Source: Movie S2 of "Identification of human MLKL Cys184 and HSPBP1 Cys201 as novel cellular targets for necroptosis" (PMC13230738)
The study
The authors study necroptosis, a caspase-independent form of regulated cell death that runs through RIPK1, RIPK3 and MLKL. They test natural compounds, including parthenolide (PTL), a sesquiterpene lactone from feverfew, in cells exposed to a necroptosis-inducing mixture called TSZ (TNFα, SM164 and the caspase inhibitor z-VAD-FMK).

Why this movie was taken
It shows human colon cancer HT-29 cells given TSZ together with PTL (10 µM in the matching figure; the movie legend gives no dose). A companion movie shows cells given TSZ without PTL. The image is a single greyscale panel from a live-cell super-resolution panoramic microscope (MH-HoliView), at 37 °C and 5% CO2. The paper names no dye or fluorescent marker for this imaging, and does not identify the bright round bodies in the cells. Frames are 5 min apart; timing starts when TNF is added. The printed clock, read as hours:minutes, runs from 00:00 to 06:05. Scale bar 10 µm.

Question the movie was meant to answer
How do the shape, surface and interior of HT-29 cells behave over about six hours in TSZ when PTL is present?

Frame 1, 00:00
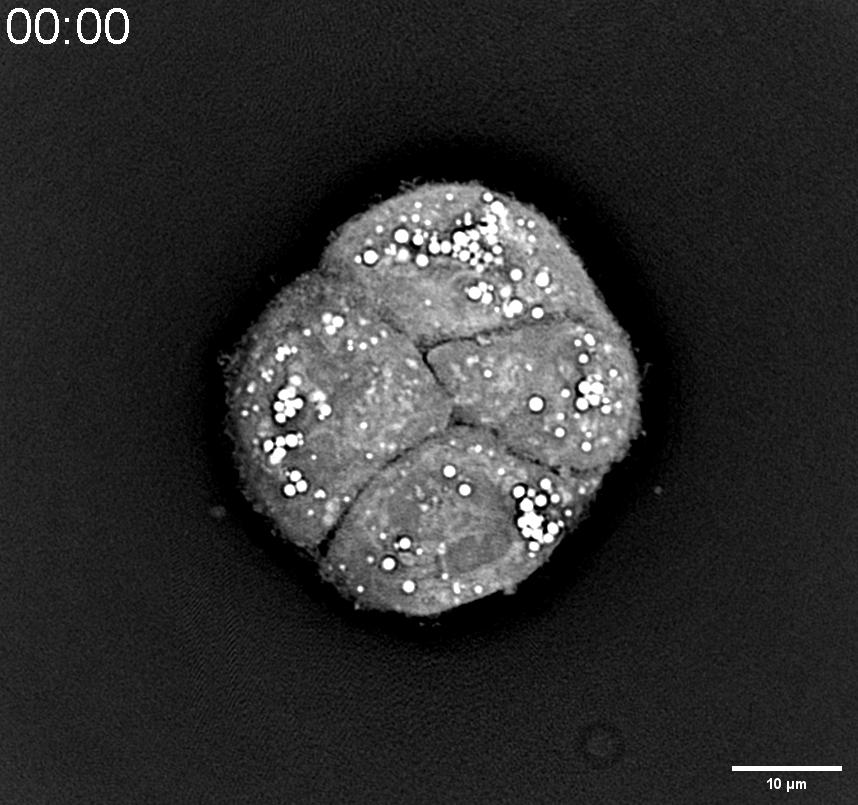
These HT-29 colon carcinoma cells form a compact epithelial island of about four cells, held together along close contacts and carrying short, microvillus-like projections on the free surface. They suit this test because, as known from other work, HT-29 cells express RIPK3 and MLKL. TNF normally engages TNFR1 and favours survival signalling. In TSZ, SM164 depletes the cIAPs that ubiquitinate RIPK1, and z-VAD-FMK blocks the caspase-8 that would otherwise drive apoptosis and cleave RIPK1 and RIPK3. RIPK1 and RIPK3 can then assemble the necrosome, and phosphorylated MLKL oligomerises and permeabilises the plasma membrane, so cells swell and rupture. The experiment asks whether that outcome appears when PTL is present.

At TNF addition the cells look intact: their outer borders are continuous, narrow seams separate neighbours, the cytoplasm is dense and textured against the medium, and no cell shows ballooning or large blebs. Each cell holds clusters of round bodies up to roughly 1–1.5 µm wide, most abundant in the uppermost cell. They are probably lipid droplets, if contrast follows refractive index, but other dense vesicles are possible. This is the pre-response baseline; morphology alone cannot show whether RIPK1, RIPK3 or MLKL is active.

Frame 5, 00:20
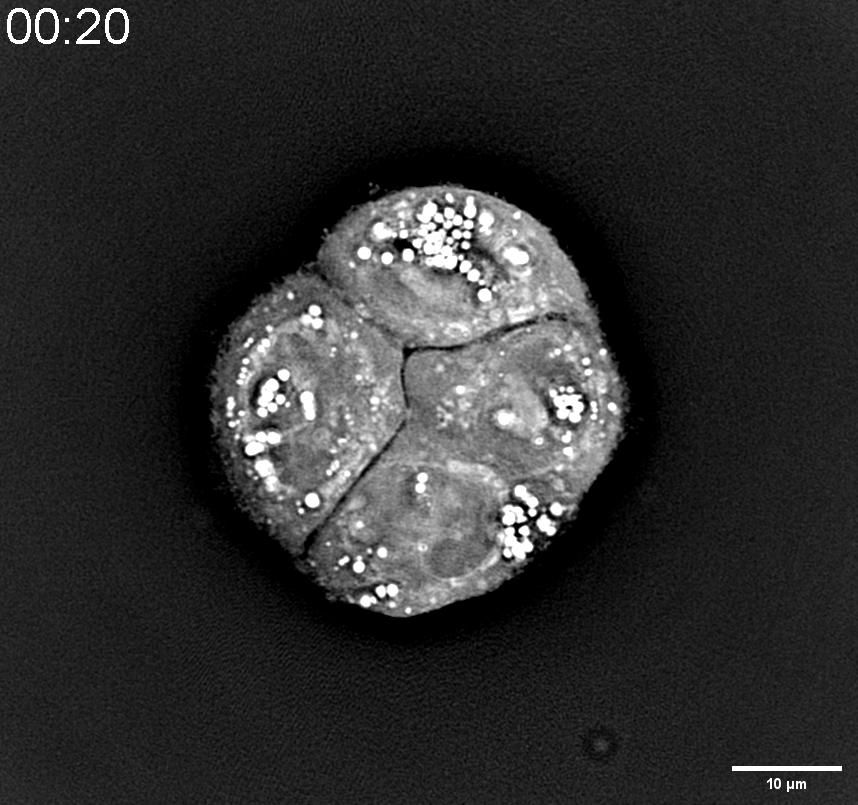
The island stays alive and mechanically active, rearranging its contents and contacts without swelling. In the upper cell, scattered round bodies gather within about 15 minutes into a compact cluster beside a smooth oval region, probably the nucleus. Motor-driven transport along microtubules could do this, though some bodies may simply have left the focal plane. Such ordered clustering suggests a working cytoskeleton rather than a death response.

The contacts of the left cell with its neighbours straighten into a sharper seam, consistent with cortical actomyosin tension at cell junctions. The seam between the right and lower cells instead fades by 00:15; a tilted or overlapping contact, or a focus shift, is more likely than fusion, as both interiors remain distinct.

The outer borders stay continuous, the island keeps its overall size, and no balloon-like blebs appear. Because TSZ usually takes hours to rupture HT-29 cells, this early integrity cannot yet be credited to PTL.

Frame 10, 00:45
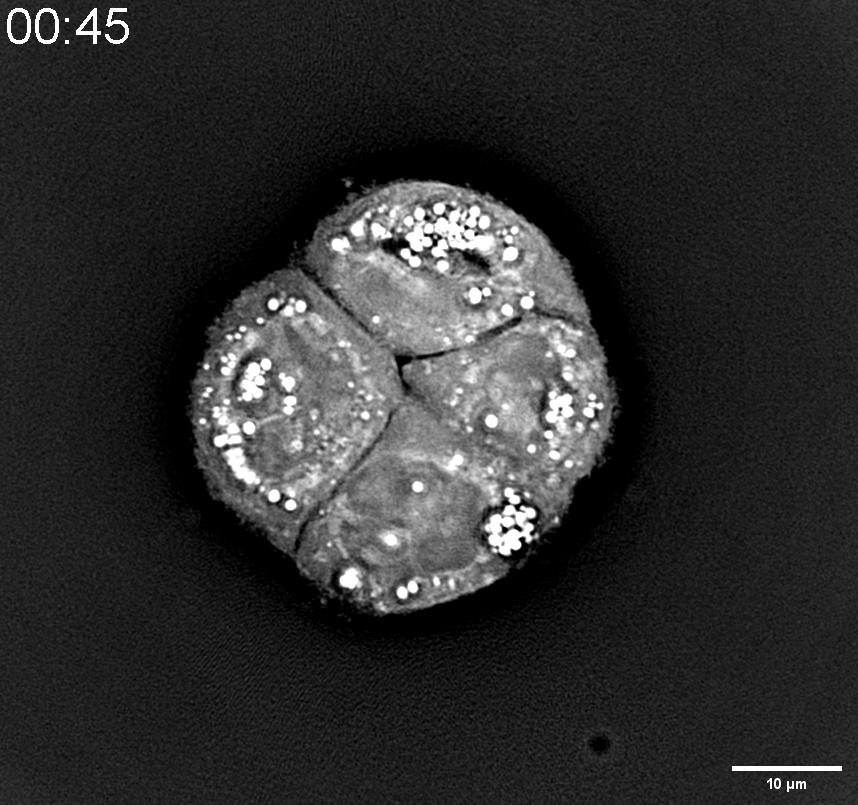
The cells are still remodelling their contacts as living epithelium and show no sign of lysis. Where the four cells meet, the short contact between the left and right cells shrinks to roughly half its length, mostly after 00:30, and the right cell narrows to a wedge. This resembles the start of a neighbour exchange, in which actomyosin shortens a junction, though a slight tilt of the cells could also contribute. The seam between the right and lower cells becomes traceable again near the centre from 00:30, supporting the earlier view that they had not fused.

In the lower cell, the loose group of round bodies packs into a tight ball by about 00:35, while the upper cell's cluster spreads into a band. Cytoskeletal transport or local crowding could do either, so neither specifically indicates death signalling.

The island nearly keeps its size (about 3% more area), its fringe of projections and its dense cytoplasm. MLKL-driven swelling is not evident. In one of two companion fields given TSZ alone, cells are already parting and rounding by 00:35–00:45, while the other is still mostly joined. The kept contacts here are therefore a first hint of a difference, not yet evidence that PTL caused it.

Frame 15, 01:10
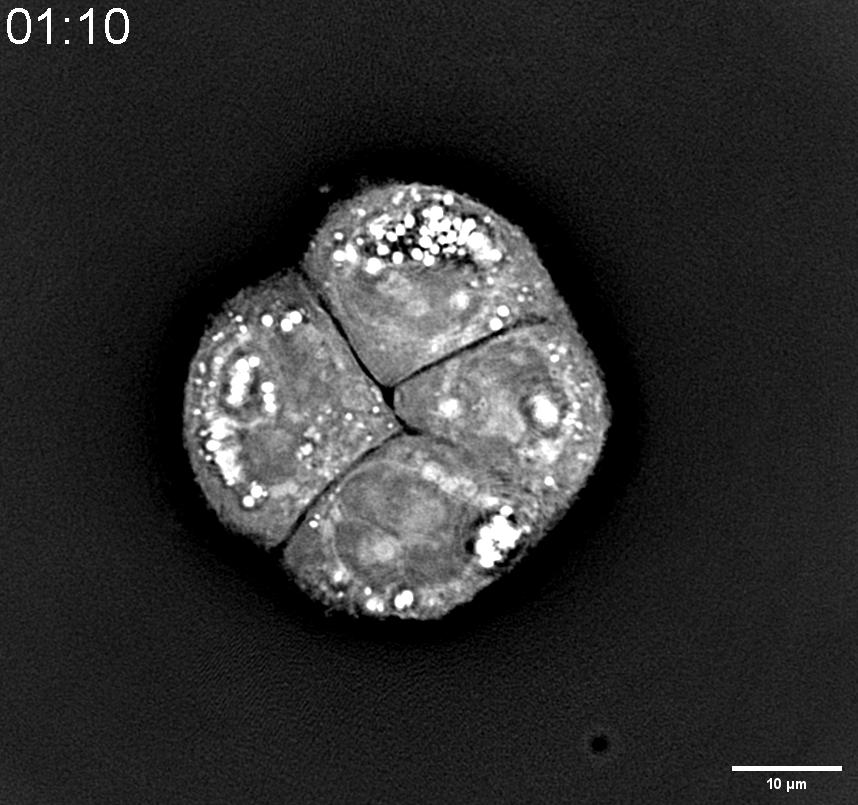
The epithelial cells keep adjusting their junctions, but the neighbour exchange suggested earlier does not proceed. The contact between the left and right cells persists and lengthens slightly instead of vanishing, while the right cell's pointed inner end becomes blunt. The upper cell's inner corner advances roughly 2–3 µm toward the lower cell, and a small cleft widens at its meeting point with the left and right cells by 01:05. Shifting actomyosin tension could pull this corner open; the narrow seams elsewhere argue against general loss of adhesion.

In the right cell, separate round bodies pack into one compact mass by about 00:55–01:00, and in the left cell a cluster lines up as a short rod inside an oval region. Crowding or transport is probable; droplet fusion is possible, but overlap or focus could also hide the boundaries between bodies.

In the lower cell, a fine line crosses the oval nucleus from about 01:05, probably a fold in its envelope. A rounded nuclear lobe was already outlined at 00:00, so the lobed shape probably predates any response to TNF.

The cells keep their dense cytoplasm, their surface fringe and nearly the same overall size, so there is still no visible MLKL-type swelling or rupture. By this time cells in both companion TSZ-only fields are separating and rounding, which these four are not.

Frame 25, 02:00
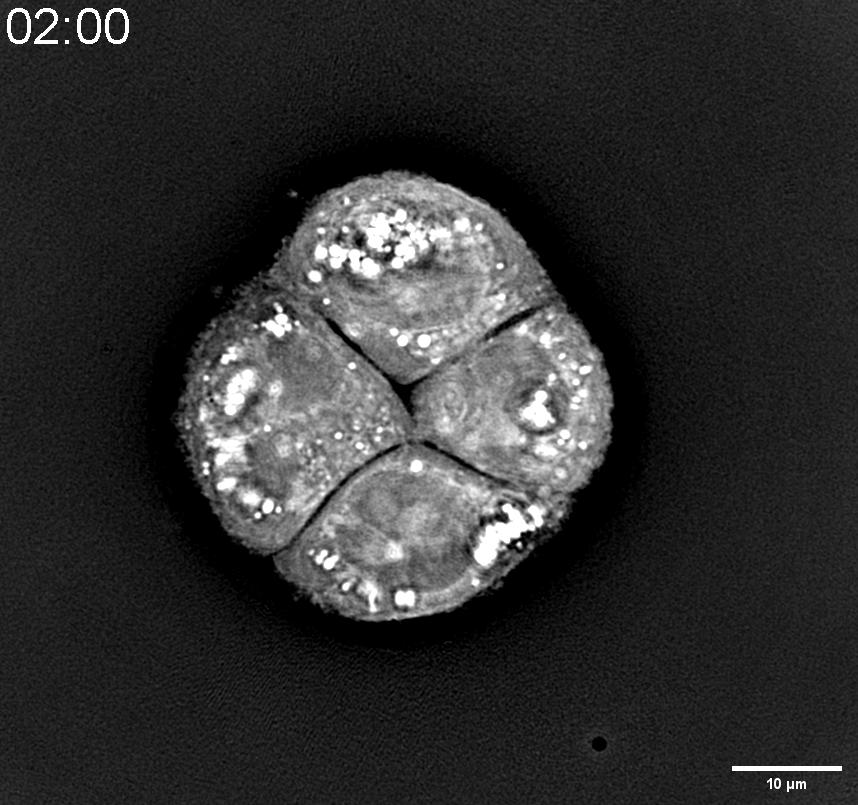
The epithelial cells keep pulling on their shared contacts, and the central cleft opens gradually from about 1.2 to 1.7 µm across, becoming triangular as the right cell's inner end rounds off. The right–lower seam, previously hard to follow, is distinct from about 01:35, while the outer part of the upper–left seam fades, probably because one cell now tilts over the other. Higher cortical tension or locally weaker cadherin adhesion could round the cells like this, but the island stays joined.

The lower cell's tight ball of round bodies loosens from about 01:45 into a band along its outer edge. The right cell's mass alternates between compact and partly separated, which weakens the earlier fusion idea and favours reversible crowding, overlap or movement through focus.

The upper cell bulges outward and the island gains about 4–5% in area over 50 minutes, so it is now slowly enlarging; spreading, rounding or mild swelling could each do this. The cytoplasm stays dense, with no ballooning or rupture. In the companion TSZ-only fields the first cells have already burst by 01:35–02:00, so the intact state here is now a real difference, although it does not show which step PTL affects.

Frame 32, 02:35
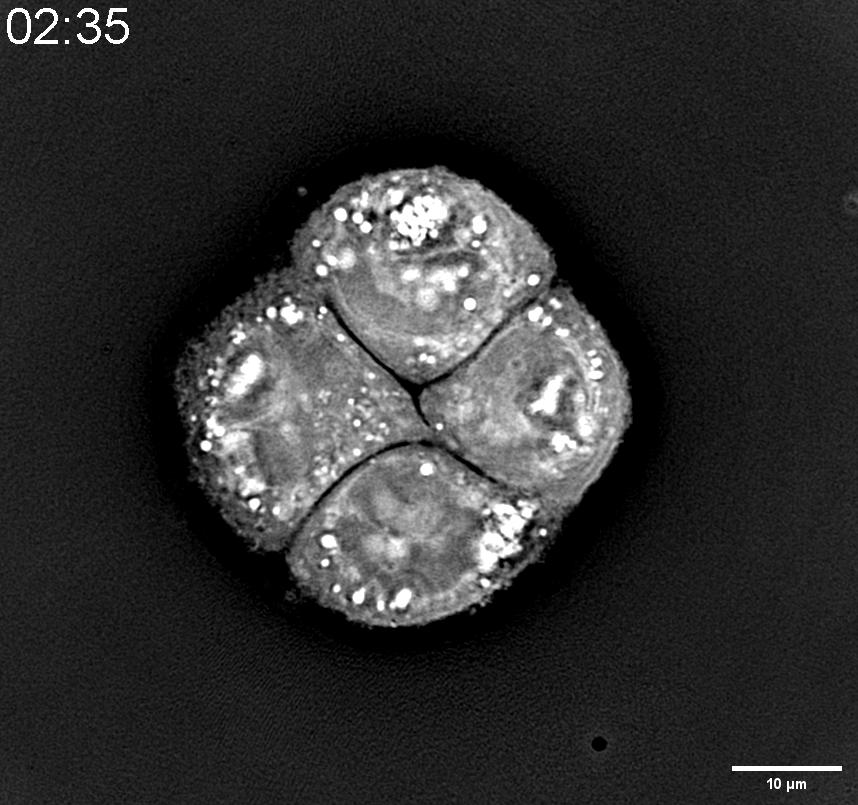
The epithelial cells go on bowing outward while their contacts change little. The triangular cleft widens to almost 2 µm by 02:15 and then narrows only slightly, to about 1.5 µm, as the left–right contact becomes a thin, curved slit. Such small back-and-forth movement fits fluctuating cortical tension better than progressive loss of cadherin adhesion. The right cell's free edge moves out about 1.5 µm, and the upper–right and left–lower seams end in deeper notches. The island gains another 3% or so in area. Such rounding probably reflects cortical contraction, although spreading or mild swelling cannot be excluded from one focal plane.

In the upper cell, the band of round bodies packs into a tight cluster by about 02:20. A second, blurred group appears over the oval region from 02:10 and resolves into separate bodies by 02:30, so they probably lie above or below the nucleus and move into focus, rather than being nucleoli.

The cytoplasm stays dense and the borders unbroken, so lytic necroptosis is still not evident.

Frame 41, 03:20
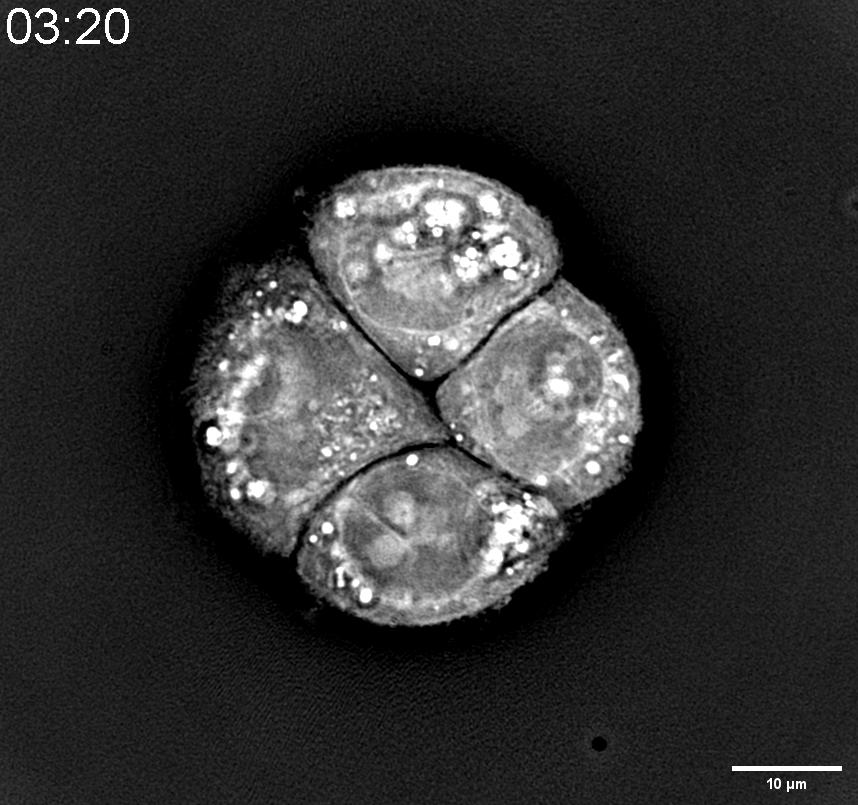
The cells stay intact and keep rounding against one another as their contents move. The right cell's inner end draws back about 1.5 µm and the central cleft widens again, to just over 2 µm by 03:00, before settling near 1.8 µm. The left cell tapers into a triangle with its free edge 1–2 µm further in, and the outer notches deepen. The island gains only about 2% in area, so cortical contraction or tilting explains most of this shape change better than osmotic swelling.

Small bodies gather in the left cell's inner corner, mainly after 03:00. In the upper cell, a second compact cluster forms beside the nucleus by 03:05, consistent with transport or displacement around it. The right cell's bright mass shrinks to a dot between 03:10 and 03:20, a change fast enough to suggest movement out of focus more than droplet consumption.

In the lower cell, the fine line across the nucleus, faint from about 02:30, becomes sharp again from 03:00, as expected of a fold in the envelope that drifts through focus. Rounded bodies on both sides of it could be nucleoli. The nucleus is not visibly condensed or fragmented, and the dense cytoplasm and continuous surface still argue against lysis.

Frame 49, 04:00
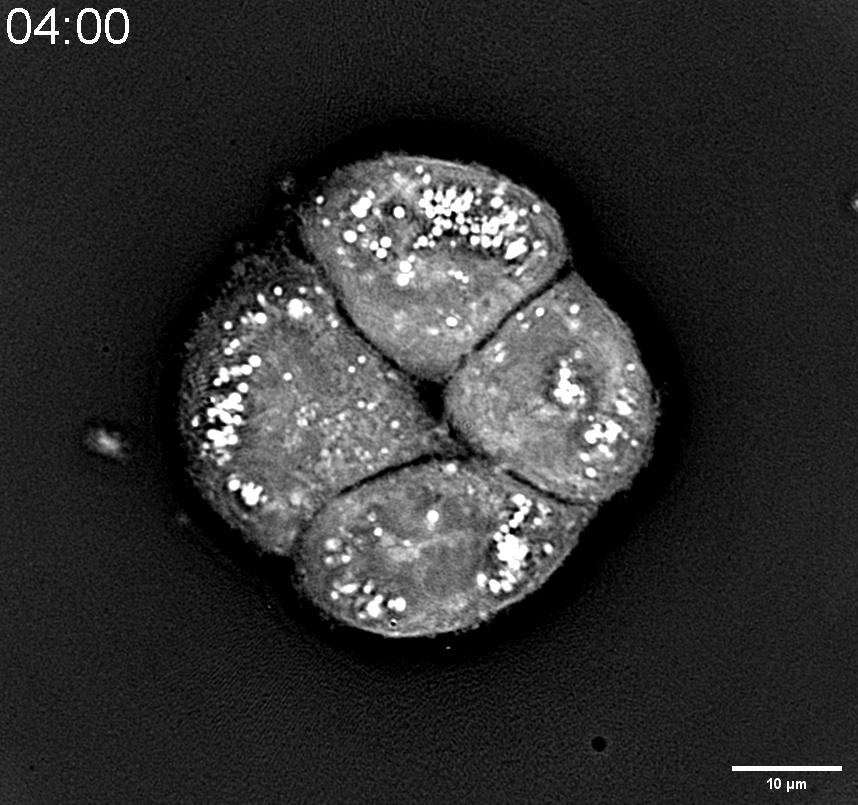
The cells remain intact and adherent, and the cleft between them keeps opening, so their contacts are still loosening and tightening. The triangular space widens from about 1.8 to 2.4 µm by 03:45 and to about 3 µm at 04:00 as the right cell's inner end stays rounded, consistent with fluctuating cortical tension. The right cell's free edge also moves out by roughly 1 µm. Spreading or mild swelling is possible, but the island's full apparent gain at 04:00, about 8%, is partly due to a change in focal plane.

That change also resolves many round bodies, so their sharper, more numerous appearance is not evidence of new droplet formation. The right cell's dot returns as a cluster of separate bodies, confirming that they were not consumed; they probably sit above, below or in a pocket of the nucleus.

In the lower cell, the nuclear line becomes branched by 03:35, probably folds of an envelope seen at another depth. No nucleus collapses, the cytoplasm stays dense and no balloon forms, so lysis is still not evident at four hours.

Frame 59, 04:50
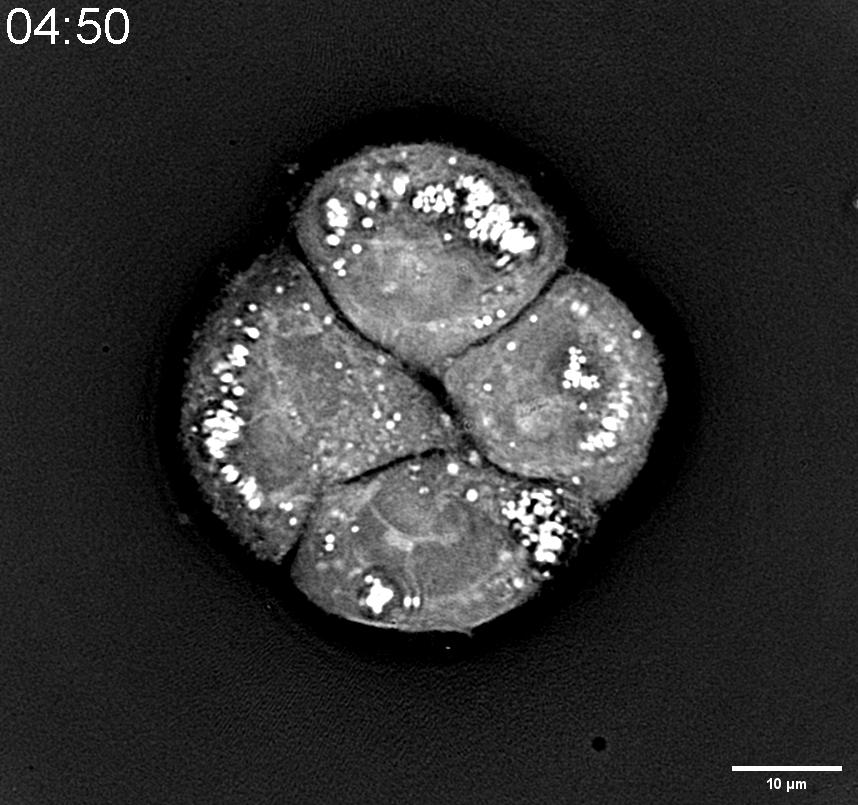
The cells remain intact at nearly five hours and are sorting their round bodies outward, away from the nuclei. In the upper cell, bodies lying over and beside the nucleus disperse by about 04:35 and settle into an arc along the outer side, exposing a smooth oval nucleus. In the lower cell, two loose groups become compact masses at opposite ends. Microtubule transport or displacement by the nucleus could do this; depth changes may contribute, but the arc holds through several frames up to 04:50, which suggests real redistribution. The right cell's cluster blurs at 04:15–04:30 and then resolves again, supporting movement through focus.

The lower nucleus keeps its branched line, now a clear Y, consistent with a deeply folded or lobed envelope rather than fragmentation.

The central cleft narrows and lengthens into a slit between the left and right cells as the upper cell shifts outward about 1 µm. Its inner tip moves the same way, so this shift is mainly displacement, but the island also gains about 3% in area in a similar focal plane, so slow enlargement continues. Dense cytoplasm and continuous borders still show no lysis. In one companion TSZ-only field only two cells remain unburst at this time, so survival of all four here fits protection by PTL.

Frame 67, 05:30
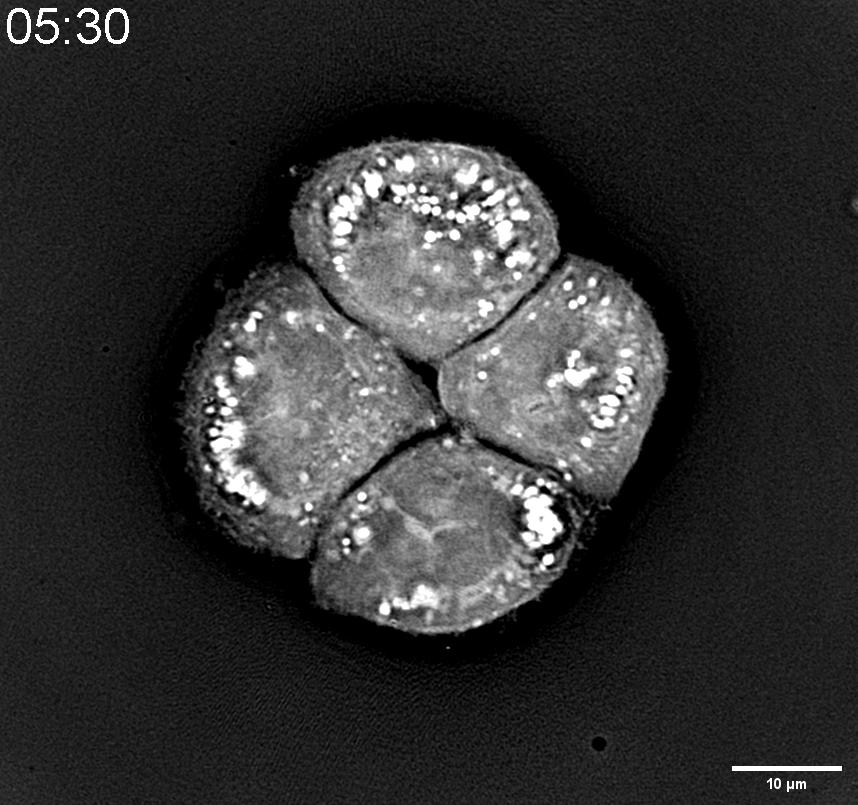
At five and a half hours the cells are still adherent and trading space along their contacts instead of swelling. The lower cell rounds up, mostly by 05:10: its side facing the left cell draws in about 1.5–2 µm while its inner surface arches toward the centre. The left cell's outer corner later follows into that space, so the two shift together without parting. The central slit shortens into a small triangle as the right cell's blunt inner end advances slightly, again consistent with local actomyosin tension.

In the upper cell, the dense outer cluster breaks up into scattered bodies, some over the nucleus by 05:30, so the outward sorting is reversible. The lower cell's small ball opens into a row, while its larger mass packs tighter. Transport and crowding, with some depth change, fit best.

The lower nucleus keeps its Y-shaped fold without fragmenting. Dense cytoplasm and unbroken, fringed surfaces show that lysis has not occurred, although upstream RIPK1–RIPK3 signalling remains unseen.

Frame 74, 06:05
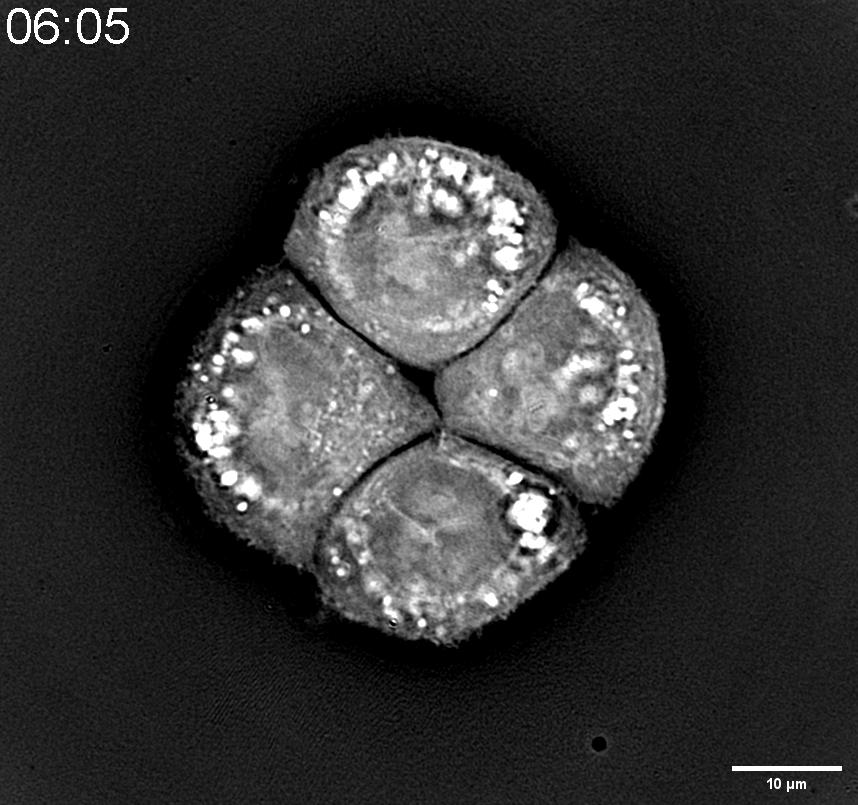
The cells end the six-hour recording intact and still reorganising their contents, with no visible turn toward lysis. In the upper cell, the bodies over the nucleus clear within about 10–15 minutes and regroup along its outer side, forming a broad arc by 06:05. This return makes the outward bias recurrent, though not fixed, as expected if transport and nuclear crowding keep repositioning them. The lower cell's outer row disperses into small bodies while its large mass rounds into a tight ball.

In the right cell, pale rings appear over the nuclear region from about 05:50 and its central cluster blurs by 06:05. They are probably bodies passing out of focus, so they do not show nuclear damage or vacuole formation.

The central cleft widens slightly, from about 2.2 to 2.7 µm, and the lower cell's free edge moves out only about 1 µm. Dense cytoplasm, unbroken borders and an unfragmented lower nucleus argue against MLKL-driven rupture in all four cells. In one companion TSZ-only field every cell in view has burst by about 06:00, and in the other all but one, so survival here fits protection by PTL; which step PTL blocks cannot be read from morphology.

